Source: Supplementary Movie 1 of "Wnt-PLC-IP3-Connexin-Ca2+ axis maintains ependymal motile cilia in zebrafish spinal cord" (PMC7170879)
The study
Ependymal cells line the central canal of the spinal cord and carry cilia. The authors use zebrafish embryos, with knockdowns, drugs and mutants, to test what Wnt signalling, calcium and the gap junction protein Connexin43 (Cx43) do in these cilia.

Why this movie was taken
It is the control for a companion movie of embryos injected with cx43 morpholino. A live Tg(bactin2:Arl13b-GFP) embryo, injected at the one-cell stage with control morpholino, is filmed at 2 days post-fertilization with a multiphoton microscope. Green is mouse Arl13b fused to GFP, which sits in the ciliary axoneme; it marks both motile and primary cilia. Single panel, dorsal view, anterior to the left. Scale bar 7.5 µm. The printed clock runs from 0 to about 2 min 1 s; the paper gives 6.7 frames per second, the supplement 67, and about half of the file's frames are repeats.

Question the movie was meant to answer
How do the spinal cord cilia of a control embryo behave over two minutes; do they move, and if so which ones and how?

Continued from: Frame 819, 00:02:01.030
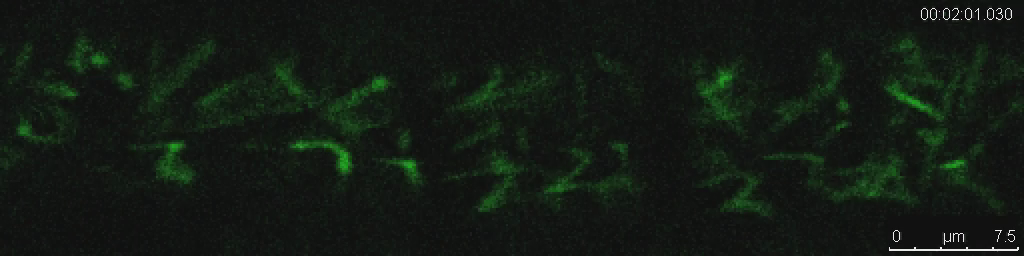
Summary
Ependymal cells extend cilia into the spinal canal, where dynein-driven bending of the motile ones is known from other work to help move cerebrospinal fluid. At 0 s, Arl13b-GFP showed only a dense population of bent, sharp or smeared cilia. By 13 s, cilia had repeatedly changed shape and returned to earlier poses without being carried away, which showed active beating in place. Along one canal edge, the posterior ends of the zigzag cilium, the arched cilium and its neighbour stayed lit in every scan, and that of a third cilium in nearly every scan, while the rest swung, probably about docked basal bodies. A mid-canal cilium, clearest at 1:05-1:32, swept an oval about 4 µm long; its posterior end was lit in 98% of scans and its anterior stem in under half, so it is probably anchored posteriorly too. An anterior ring that opened and closed suggests a cone-like sweep. An anterior slanting shaft kept its upper end within about 0.1 µm and only tilted slowly. Beating continued to 2:01 without measurable decline. Many sharp bends and loops probably combine several beat positions within one scan.

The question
The movie answers the question partly. Many control cilia clearly move: they beat about fixed points and sustain this for two minutes, as 0:00, 0:29, 1:06, 1:31 and 2:01 show. In these frames the neighbour's posterior end stays put while its free part is flat, hooked or upright. A few cilia do not beat, such as the slanting shaft and small spots near the anterior end, but Arl13b-GFP marks both types, so they could be primary or resting motile cilia. How the cilia beat is less clear. New scans arrive about every 0.3 s, too slowly to follow beats reported at 12-15 Hz or, in younger embryos, near 38 Hz (PMC6989091). Within single scans, however, the arms of a zigzag or loop recur about 1.7-3 µm apart along the slow scan direction. That corresponds to tens of milliseconds and suggests a beat somewhere between about 8 and 60 Hz. This is only a rough range, and waveform cannot be read. One control embryo alone also says nothing about Cx43.

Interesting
First, the cilia whose anchors can be judged seem to be fixed posteriorly, along one edge and in mid-canal, with their free parts pointing anteriorly. I am fairly sure of the edge anchors and less sure of the mid-canal one. Other work describes canal cilia tilted toward the tail (PMC6989091), so either these belong to another wall or level of the canal, or the fixed points are not all bases. Basal-body and membrane labels, with optical sections and a planar-polarity mutant, would test this.

Second, neighbours are not phase-locked. The arched cilium repeats poses while its neighbour differs (0:45-0:50, 1:47-1:50), and over about 400 scans its pose tells nothing detectable about its neighbour's, although two parts of one cilium predict each other well. I am fairly sure of this for the edge cilia, but a weak or intermittent coupling could be missed. Imaging at several hundred frames per second, with phase analysis, would settle it; the same data would test the cone-like sweep.

Third, round Arl13b-GFP spots several times move anteriorly over successive scans at roughly 5-9 µm/s (1:05-1:08, 1:20-1:21, 1:27-1:28, 1:31-1:32). They might be shed ciliary membrane carried by the fluid, and the anterior direction fits the flow reported for the dorsal canal. I am only moderately sure: the tracks are short, pooled spot movements show no overall direction, some spots move slowly, reverse or settle near the wall (1:28-1:29, 1:43-1:47), and end-on cilia could mimic tracks. Fast volumetric imaging with injected beads and a second membrane marker would separate these.

